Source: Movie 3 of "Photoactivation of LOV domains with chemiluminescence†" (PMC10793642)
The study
The authors test whether blue light made by a chemical reaction, instead of a lamp or laser, can be used with light-sensitive LOV domain proteins, on beads, lipid vesicles and cells.

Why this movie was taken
It is the test with living cells. Human leukaemia HL 60 cells were differentiated with DMSO into neutrophil-like dHL 60 cells and stimulated with PMA (1 µM) to provoke a respiratory burst. HRP, the luminol analogue L-012 and NaN3 (a catalase inhibitor) were added so that reactive oxygen species could feed the light reaction. Red: DiD dye labelling the cell membranes (one figure legend names the dye differently). Green: BcLOV4-mCherry, a blue-light-sensitive protein, added to the surrounding solution at 50 nM. Single-panel confocal movie. The printed clock, read as h:min:s, runs from 00:12:50 to 00:58:10 in the usable frames, about 10 s apart if evenly spaced; its zero point is not stated. Scale bar probably 20 µm, as in the matching figure.

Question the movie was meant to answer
Where is the green protein relative to the cells, and does its amount or distribution change over time?

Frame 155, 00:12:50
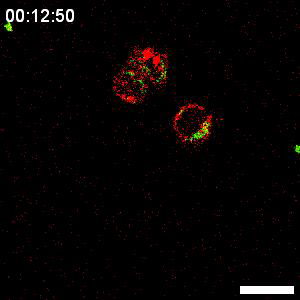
These neutrophil-like dHL-60 cells, meant to supply the light that recruits a protein to their own surface, have already gone from bare to patchily coated. In neutrophils, PMA activates protein kinase C, which drives assembly of the NADPH oxidase. The oxidase makes superoxide that becomes hydrogen peroxide; here HRP should use that peroxide to oxidise L-012, which emits blue light, while azide spares peroxide from catalase. Blue light absorbed by BcLOV4's flavin exposes a lipid-binding region with a preference for anionic phospholipids. Healthy cells keep most of these, notably phosphatidylserine, on the inner leaflet, so binding from outside may depend on how much is exposed.

At 00:00:00 all three cells carry DiD but no detectable BcLOV4-mCherry. The single cell then has a DiD-dense half beside a dark half, and BcLOV4 first shows on it at about 00:05, from about 00:07 as strands bordering that dense region. The touching pair follows at about 00:09:30. By 00:12:50 BcLOV4 forms a crescent on one side of the single cell, partly overlapping the membrane and partly just inside it, with a trace opposite; the pair holds scattered grains and little over its dense DiD patches, which are probably folded or internalised membrane, or dye clumps. Bright particles away from the cells are probably aggregates or debris. A gain from zero on all three cells argues against simple autofluorescence, but cannot by itself separate light-driven binding from uptake or sticking aggregates.

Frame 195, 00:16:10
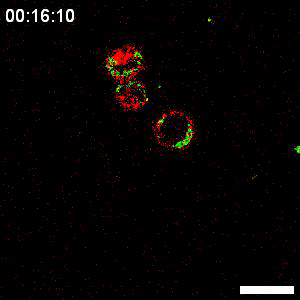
The touching pair now carries more BcLOV4, in a more ordered pattern. The earlier scattered grains have given way, mostly from about 00:14:30, to broken arcs along the sides and lower part of the upper cell, and to a fainter arc in its partner's upper half. This fits recruitment to membrane, but the two cells also swung from an oblique overlap to a stacked arrangement, so a different slice through them could explain part of the gain. Some arcs lie inside the DiD edge, so uptake into vesicles remains possible.

The single cell is the steadier test: its crescent persists and now follows the rim more closely, while most of its membrane stays nearly bare. Light spreading from a soluble reaction should not favour one side so strongly, so local lipid exposure or pre-existing clusters probably set the pattern. All three cells shifted while a nearby particle stayed put, so the stage did not drift; they stayed round, suggesting loose attachment rather than crawling.

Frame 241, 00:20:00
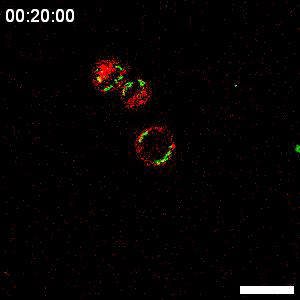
BcLOV4 is being rearranged on the cells more than it is accumulating. In the single cell the main crescent thins briefly around 00:16:30, thickens again to about 3 µm from 00:16:50, and from about 00:19:20 narrows to an arc of about 2 µm along the DiD rim, while the small patch opposite, present throughout though flickering in brightness, is longer by the end. That could be clustered protein spreading or detaching, or the cell tilting or shifting in focus; a steady build-up driven by the cell's own light is not evident in these four minutes.

This cell travelled roughly 10 µm with its crescent facing the same way, so it probably slid or drifted rather than rolled. The crescent lies to the side of its path, which argues against a trailing uropod.

In the pair, the upper cell swung around its partner, back to an oblique arrangement. Arcs persist in both, so the earlier gain was not just one favourable slice, though they still fluctuate. They lie mostly away from the DiD-dense regions, often bordering darker interior, so internal membrane remains a possible site.

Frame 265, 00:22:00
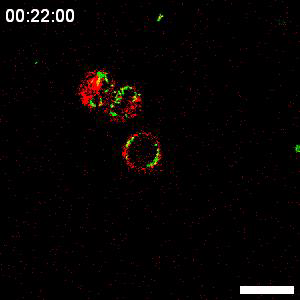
The single cell now holds BcLOV4 stably in two opposed regions: the smaller patch lengthens slightly, while the main arc briefly thickens around 00:21:00 and thins again. A lasting second patch fits protein attached to two membrane domains better than a passing slice. Both still face the directions they did before, but polarised excitation of oriented fluorophores is an unlikely cause: in the study's vesicle movies DiD is clearly brighter on two opposite sides, yet BcLOV4 still outlines the whole membrane, without the long bare stretches seen here.

The pair changes more. The partner's short arcs become a nearly complete, broken ring around a dark interior, with further clusters beside it. Part of this ring lies inside the cell edge, so it could mark an internal compartment or a fold seen obliquely. In the upper cell, BcLOV4 gathers from about 00:21:00 into a thick patch beside and partly over dense DiD, weakening my earlier point that the two mostly avoid each other.

The pair shifted about 4-5 µm in the first minute and the single cell only about 2 µm; in the last 20 s all three moved the same way, probably carried by fluid.

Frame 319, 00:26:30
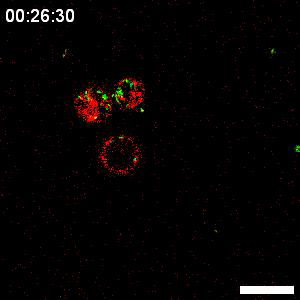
The single cell has lost nearly all detectable BcLOV4 from its membrane. Both arcs last until about 00:24:40. By 00:25:00 one has narrowed while the opposite one thickened; by 00:25:40 mainly a short patch of the latter remains, and at 00:26:30 only specks cover less than a tenth of the rim. The DiD ring keeps its size, and a stationary particle stays bright, so a large focus shift or general signal loss is unlikely. BcLOV4 is known to stay on membrane for only about a minute after its flavin relaxes in darkness (PMC9308134), so fading light is fast enough in principle. But light from a reaction in the shared bath should fade for every cell, and the touching pair keeps nearly all its BcLOV4 until 00:26:00, while the single cell empties. The staggered loss fits patches detaching or rotating out of the slice better.

The pair swings side by side with less overlap. Its BcLOV4 forms clear, partial rings around dark interiors until 00:25:40, then breaks into grains and clumps. Part of the partner's ring followed its outer edge, which weakens the internal-compartment reading I suggested.

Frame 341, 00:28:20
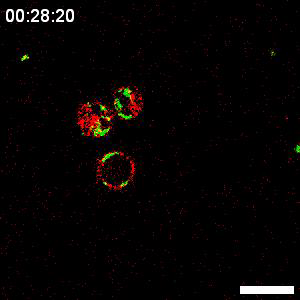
The single cell regains BcLOV4 on two opposed stretches of its rim within 20 s, by 00:26:50, and both then persist. This speaks further against fading and returning light: new recruitment would have to rebuild thick arcs at two sites that quickly. More likely the patches lasted while the cell turned them out of the slice and back, and they return about 25° further round the rim than before. Its DiD ring is about the same width as at 00:26:30, so the slice probably stays near the cell's middle, where a small rise or fall would also leave the ring unchanged. By the end the second patch is two short pieces, which could be splitting or another slice change.

The pair also recovers more continuous BcLOV4. The left cell gains a thick patch next to and over its dense DiD by 00:27:40; its partner gains a large cluster and, latest, an arc along its lower edge. Some real accumulation is possible. All three cells move about 3-6 µm the same way while fixed particles stay put, so flow or sliding probably carries them.

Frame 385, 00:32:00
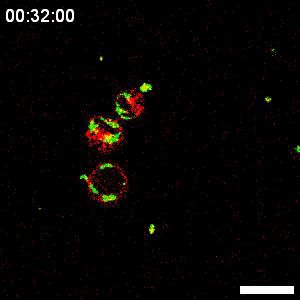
The cells are gaining BcLOV4 patches, though not evenly. On the single cell the two opposed arcs persist and trade prominence, the lower one peaking at 00:29:00. A small spot on the flank between them, there from the start of the interval, becomes a distinct third arc abruptly at 00:31:30. In the same frame a hook-shaped clump carrying BcLOV4 and DiD appears just outside that flank. An arc and a clump that arrive together within 10 s fit the cell turning both into the slice better than slow accumulation or fresh capture, and the new arc weakens the polarised-excitation idea further.

The left cell of the pair swings beneath its nearly stationary partner, as if tethered at their contact. Its BcLOV4 grows from broken pieces into thick patches around a dark interior between about 00:30:50 and 00:31:20, partly over dense DiD. The partner's arcs hardly change.

Drifting BcLOV4 particles offer a second route. Several also give DiD signal, so they may be membrane fragments or mixed aggregates. One passes a few micrometres from the single cell around 00:30:10 without touching it. The hooked clump stays against the rim to the end of the interval, so attachment of preformed clusters remains possible alongside light-driven recruitment.

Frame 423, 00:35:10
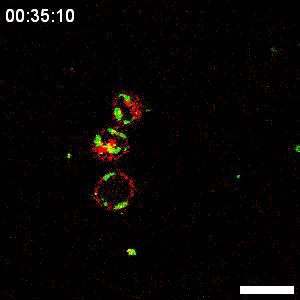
The single cell keeps its BcLOV4 patches without a net gain, and they behave as parts of its surface. Its three arcs turn about 20° the same way around the rim by about 00:33:30, keeping roughly their spacing, and the hooked clump outside the flank turns with them, drawn to the rim by a DiD-positive bridge. The cell probably rolled slightly, which further weakens fixed polarised excitation as the source of the pattern.

The third arc shrinks to specks, so slow accumulation there looks unlikely. By 00:34:00 only two small patches remain, yet thick BcLOV4 is back at the bottom of the cell by 00:34:40 and the opposed arcs are clear at 00:35:10. Tilt or a changed slice probably still explains much of this.

The clump leaves view at 00:33:30 just as the arcs shrink, and a similar one reappears at 00:34:30 on the same flank at the same distance from the rim. A clump that stays tethered and dips in and out of the slice explains this better than one that detached.

The pair stays together; the upper cell's broken flank arcs gather into a thick patch, while its partner's patches over and beside dense DiD persist. This looks more like local regrouping than spread along the membrane.

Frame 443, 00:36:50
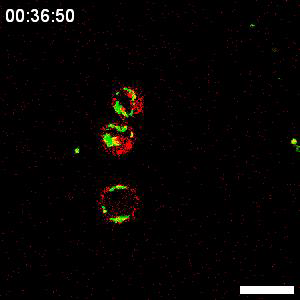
The single cell keeps its BcLOV4 on fixed patches of surface, and the whole pattern turns with the cell. Its two opposed arcs and the small flank patch rotate roughly 10-25° around the rim in the same direction, nearly holding their spacing. The lower arc fades to fragments from 00:35:20 to 00:36:00 and is thick again by 00:36:20, while the opposite arc persists, so tilt is likelier than unbinding and rapid re-recruitment.

A hooked clump carrying both DiD and BcLOV4 sits on this cell's flank from 00:35:20 to 00:36:00, then is gone. It has the shape, size and position relative to the arcs of the earlier one, and it is in view exactly while the lower arc is out of it, so it is probably the same tethered clump carried through the slice as the cell tilts.

Between 00:36:00 and 00:36:20, the lower cell of the pair also switches from separate patches to one thick BcLOV4 mass partly over DiD. Such coincident changes suggest a shared jolt or focus shift more than a burst of recruitment. The single cell now separates from the pair, widening the gap by about 6 µm, so uniform flow cannot explain all the motion.

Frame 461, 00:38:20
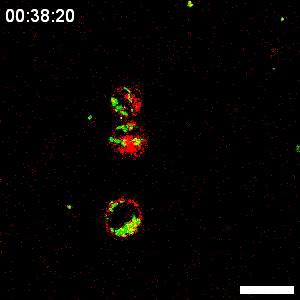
The single cell shows its thickest BcLOV4 crescent so far, and the signal now reaches well inside the rim. Its lower arc widens from about 00:37:20, fastest between 00:37:40 and 00:37:50, into a partly DiD-positive band roughly 5 µm deep. That is far too thick for a membrane cut edge-on, and the DiD ring keeps its width to about 1%, so the slice is still near the cell's middle rather than grazing its surface. DiD inside the rim rises together with BcLOV4, so the slice has probably met a DiD-rich body under the membrane that also carries BcLOV4. This cell already showed a DiD-dense region in the first 8 minutes, when BcLOV4 was absent or just appearing, so the membrane there may be old even if its protein is new. Turning would bring it into view: the opposed arcs rotate together by about 20-30°, although the upper one breaks into specks before re-forming. Real recruitment remains possible.

A clump carrying both DiD and BcLOV4 passes about 10 µm away without touching, so it did not supply the gain. The pair's lower cell swings about 4 µm sideways beneath its steadier partner, and its thick BcLOV4 mass thins to a broken band along dense DiD. These opposite changes do not support a shared surge of light-driven binding.

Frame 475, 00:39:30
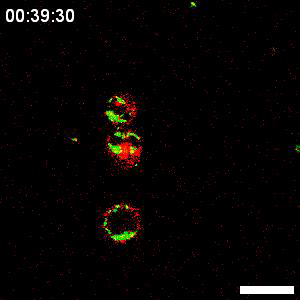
The single cell turns its deep BcLOV4 band partly out of view. From about 00:38:30 the band narrows to a crescent roughly 3 µm deep, and the DiD inside the rim fades with it, as expected if one DiD-rich, BcLOV4-carrying region rotates through the slice. The DiD ring keeps its width, so this gives no sign that the slice moved toward or away from the cell's middle, and it does not decide between folded membrane under the surface and a thick deposit on it. The crescent and the opposite arc turn the same way, by about 10-25°, although the opposite arc breaks into specks and small specks now line the flank between them. The protein still moves with the cell.

The pair's upper cell gathers its flank pieces into one thick patch by 00:39:00. Its partner forms a nearly continuous arc along its upper rim by then, which splits by 00:39:20 as the patch beside dense DiD thickens. Regrouping or tilt fits better than a shared burst of light-driven binding. A BcLOV4 speck meets the single cell's rim at 00:38:30 and is gone 10 s later, again without visible capture.

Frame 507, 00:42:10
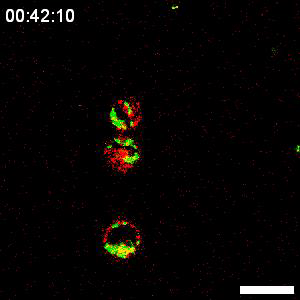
The single cell again carries a deep BcLOV4 mass on its lower side, and this time the mass persists. The crescent widens from about 3 µm to more than 5 µm, mostly between 00:40:20 and 00:40:50, and to nearly 6 µm by the end, becoming increasingly DiD-positive. The cell's ring is about as wide as before, and a near-equatorial slice should cut surface membrane almost edge-on, so folded or internal membrane carrying BcLOV4 is a serious option. DiD and BcLOV4 deepen together, which fits the same DiD-rich region turning back into the slice. Local recruitment could add to it, but the opposite arc gains little and the left flank specks fade, which does not suggest a cell-wide response to light. No visible particle supplied the gain.

In the pair's lower cell, BcLOV4 shifts from patches on both sides of the dense DiD to one thick patch on the right side by 00:42:10, probably through rolling or regrouping. The upper cell's fragments become longer arcs around a dark interior. The single cell drifts about 6 µm, farther than the pair.

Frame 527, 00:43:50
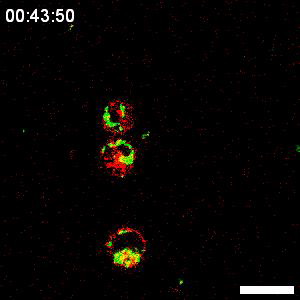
The single cell shows its BcLOV4 as a compact body rather than spread along the membrane. By 00:43:00 the crescent's left end has withdrawn, and the mass is roughly 10 µm wide and 7 µm deep. At 00:43:50 DiD is strong in its centre and BcLOV4 stronger around its edge. The outer ring keeps its size and the opposite arc hardly turns, which weakens simple tilt. The cell now resembles its own appearance at 00:00-00:03, when a DiD-dense half lay beside a dark half and carried no BcLOV4. This is therefore probably the same DiD-rich membrane turned back into the slice, now coated, rather than membrane newly taken up. If so, like regions compared across 40 minutes show a real gain of BcLOV4. A small flank patch appears by 00:43:00 and persists; it may be new or left behind by the crescent.

The pair's lower cell keeps its thick patch against dense DiD, so the single cell increasingly resembles it, while its upper arcs join more continuously around a dark interior. A BcLOV4 clump lies near or against this cell at 00:42:40 and 00:43:20, but one is separate by 00:43:50, so lasting capture is not shown. In this interval itself there is no rapid cell-wide jump in binding.

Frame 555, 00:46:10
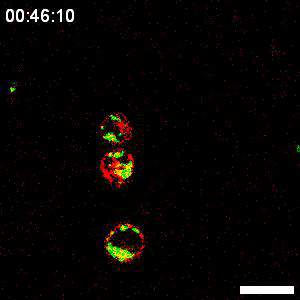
The single cell's BcLOV4 mass flattens from a compact body into a crescent along the rim. It stays rounded until about 00:44:40, flattens by 00:45:00, and from 00:45:20 lines the lower-left rim, still partly DiD-positive and about 5 µm deep. DiD inside the rim falls with it, so the DiD-rich region is probably turning partly away. Over the interval the crescent, flank patch and opposite patch turn roughly 15-25° the same way. That fits a coated region carried by a rolling cell; the steady ring width means membrane anchored just inside could turn likewise. A second patch beside the top one could be a split or a new slice.

In the pair, the upper cell's long arcs shorten to two opposed patches by 00:45:20, while its partner's thick patch thins, then broadens beside dense DiD. With no shared gain here, a new rise in light-driven recruitment is not evident. The pair and single cell approach by about 5 µm, moving in opposite directions, so uniform flow cannot explain their motion.

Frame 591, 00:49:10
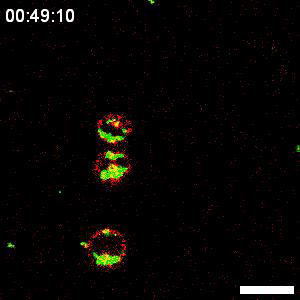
The pair gains BcLOV4 while the single cell does not. Between 00:46:10 and 00:46:40 both cells of the pair step up together and keep most of the gain: the upper cell's separate patches join into a lower arc, and its partner's patch spreads from one side over much of the dense DiD. By 00:49:10 it is a broad mass, and BcLOV4 overlaps about two thirds of that dense DiD, against roughly half at the step. Recruitment to existing clusters is possible, but a jump shared only by two touching cells, with the neighbour unchanged, also fits the pair turning as a unit.

The single cell's crescent contracts into a compact bottom mass by 00:48:10. Its crescent, flank patch and top signal turn roughly 20-30° together, again suggesting protein carried by the cell. From 00:48:50 a clump with BcLOV4 and DiD sits just outside its flank, and the flank patch is gone by 00:49:10. The clump lies at the distance and near the place, relative to the top patch, of the hooked clump last seen at 00:36:00, so it is probably that tethered clump returning to the slice; shedding of a new fragment is not needed.

All three cells now carry BcLOV4 mainly at top and bottom. Independent rolling should not align them, but polarised excitation could at most modulate the brightness of real patches, since it leaves no bare stretches on the vesicles.

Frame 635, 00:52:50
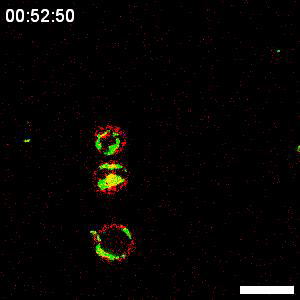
The single cell's BcLOV4 again turns with the cell. The bottom mass opens into a crescent about 3 µm deep, mostly after 00:51:40, and the DiD inside the rim fades with it while the ring keeps its width, so the DiD-rich region is probably rotating out of the slice and leaving the coated rim. Crescent and top patch turn roughly 30-45° together. They now lie on an oblique axis, so the top-and-bottom alignment was temporary and polarised excitation again looks weak.

The clump outside this rim stays attached for the interval, though faint at moments, and moves around it in the same direction, though less far. It is probably a captured aggregate or a membrane fragment that has been tethered since at least 00:31:30. A BcLOV4 arm joins it to the crescent from about 00:49:40 to 00:51:30, so attached clump and coated membrane can be continuous.

In the pair, the upper cell's lower arc gives way to a broken ring around a dark interior after 00:51:40. Its partner keeps its broad mass, which overlaps DiD more fully. These separate changes favour rotation and regrouping; a new shared light-driven rise is not evident.

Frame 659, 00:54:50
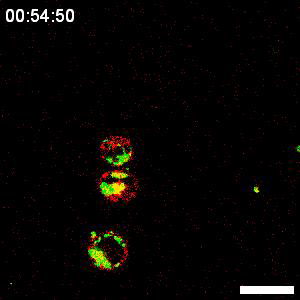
The single cell is probably turning a fixed set of BcLOV4-coated patches through the optical slice. From 00:53:10 to 00:53:50 a thin crescent runs along the bottom and left flank, opposite the upper-right arc, coating much of the rim. From 00:54:10 it retracts into a DiD-positive band on the lower left, more than 5 µm deep by 00:54:50, while the opposite arc breaks into pieces. DiD deepens with BcLOV4, so the band is probably the DiD-rich region returning. The clump outside the rim fades to a speck or nothing while the crescent is thin, then returns in about the same place as it thickens. A tethered clump leaving and re-entering the slice explains both changes better than shedding or unbinding.

In the pair, BcLOV4 leaves the upper cell's ring and gathers on its lower side after 00:54:10. Its partner's mass keeps its size, while DiD-only membrane spreads on the right flank, probably by rolling. No further shared gain points to a new rise in light-driven recruitment in this interval.

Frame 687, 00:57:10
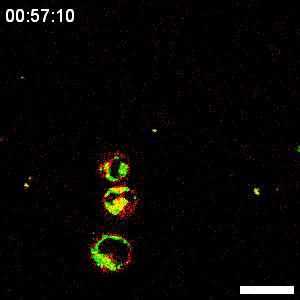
All three cells now show longer stretches of BcLOV4, the nearest yet to a shared gain, though it is staggered. The upper cell of the pair changes first: its lower patch extends into a ring around a dark interior by 00:55:20-00:55:40, later thicker on the right. Its partner's top patch then lengthens into an arc beside its persistent central mass. In the single cell, upper fragments join from about 00:56:00, and by 00:57:10 they continue down the left flank to the thick band, leaving the right flank mainly DiD-only, with nearly four fifths of the rim now coated.

Late light-driven recruitment to membrane near existing clusters is possible. A nearly stationary particle keeps about the same brightness and the cell-free background does not rise, so a general brightening or focus gain is unlikely, although each cell can still turn on its own.

The clump outside the single cell fades after 00:56:20, again as the left flank becomes coated. This supports a changed slice, although the band staying thick weakens the link I drew with crescent thinning. The arc was already joining beforehand, so the clump was not its sole source.

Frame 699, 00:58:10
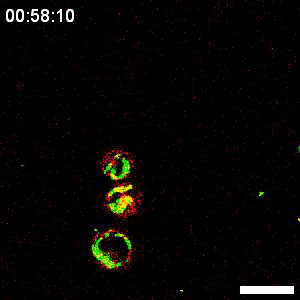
The single cell ends this sequence with BcLOV4 along about four fifths of its rim, against about a third at 00:12:50, when one crescent dominated. Over this last minute its upper arc extends down the right flank, which was mainly DiD-only, mostly between 00:57:40 and 00:58:00. The lower-left band stays in place but thins slightly, so whole-cell rolling in the image plane cannot explain the change. Late recruitment is possible, but tilt could also trade a deep band for a longer edge-on rim. A brighter focus is unlikely, because the roughly stationary particle dims as the flank gains signal.

The pair does not share this last gain. The upper cell's ring loses its left side around 00:57:40-00:57:50 and partly regains it, while its partner keeps its top arc and DiD-positive central mass. Over the whole time, though, BcLOV4 has risen about three- to fourfold on every cell since 00:12:50, from nothing at 00:00:00, while the background stayed flat. Movement explains the fluctuations, but not a rise shared by three cells. BcLOV4 does accumulate on the cells, in patches. Whether self-generated light drives this needs dark, unstimulated or no-L-012 controls.

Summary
In this design, PMA-stimulated dHL-60 cells should make peroxide, HRP should use it to oxidise L-012, and the resulting blue light should expose BcLOV4's lipid-binding region. The movie shows only the protein, not oxidant or light. At 00:00:00 all three cells are bare. BcLOV4 appears on the single cell at about 00:05 and on the touching pair at about 00:09:30, and by 00:12:50 it forms a crescent on the former and scattered grains on the latter. The pair gains broken arcs, then larger patches in steps, notably around 00:31 (lower cell) and 00:46:30 (both). The single cell keeps two opposed patches, nearly loses them at 00:26:30 and regains them by 00:26:50 while the pair keeps its signal, so it probably turned them out of the slice. From 00:37:20 a band up to 7 µm deep comes and goes together with DiD inside the rim, probably a DiD-rich region turning through the slice. By 00:58:10 the single cell is coated along about four fifths of its rim, and all three cells carry about three to four times the BcLOV4 signal of 00:12:50. The rise is uneven from minute to minute but clear over the hour.

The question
BcLOV4 is patchy and cell-associated, and it increases. On the single cell it follows parts of the DiD rim (00:28:20, 00:58:10), but sometimes extends several micrometres inward (00:38:20, 00:43:50), so surface and internal membrane are not fully separated. In the pair it forms arcs around dark interiors and masses over dense DiD. Rolling and tilt cause much of the short-term change in a single slice, but not the net gain: it starts from zero, all three cells share it, the cell-free background stays flat and fixed particles do not brighten. The single cell also shows a similar DiD-dense view at 00:00-00:03 without BcLOV4 and at 00:43:50 with much. The study's two vesicle movies show a comparable slow build-up, but around the whole membrane. The movie cannot show that the cells' own light caused the gain, or exclude uptake and sticking aggregates: no unstimulated, dark or no-L-012 control is included.

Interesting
1. BcLOV4 patches on the single cell repeatedly turn together while neighbouring membrane stays nearly bare, unlike on vesicles. A hooked clump keeps returning at the same place outside its rim from 00:31:30 on, sometimes joined to the coated membrane. The patches may mark stable lipid domains, perhaps exposed phosphatidylserine, or deposited aggregates. I am fairly confident of the patchiness, but not of its cause. Annexin V co-staining, z-stacks and photobleaching would help.

2. Dense DiD is BcLOV4-free in the first minutes and later overlaps it: in the pair's lower cell about a fifth at 00:38:20 and two thirds from 00:48 on. Because the single cell's DiD-rich region was there before the protein, binding to existing folded membrane is as likely as new uptake; rolling adds to the changes, and confidence is low. A membrane-impermeant quencher, an endocytosis inhibitor and z-stacks could separate these.

3. All three cells stay round for the hour, while the pair swings around a lasting contact. PMA-treated neutrophils flatten within about 30 min on glass (PMC10486724), so this could mean homotypic adhesion with poor substrate attachment, or incomplete differentiation or activation. The behaviour is clear, its cause uncertain. CD11b staining, integrin-blocking antibodies, adhesive coatings and a parallel oxidant assay would test it.

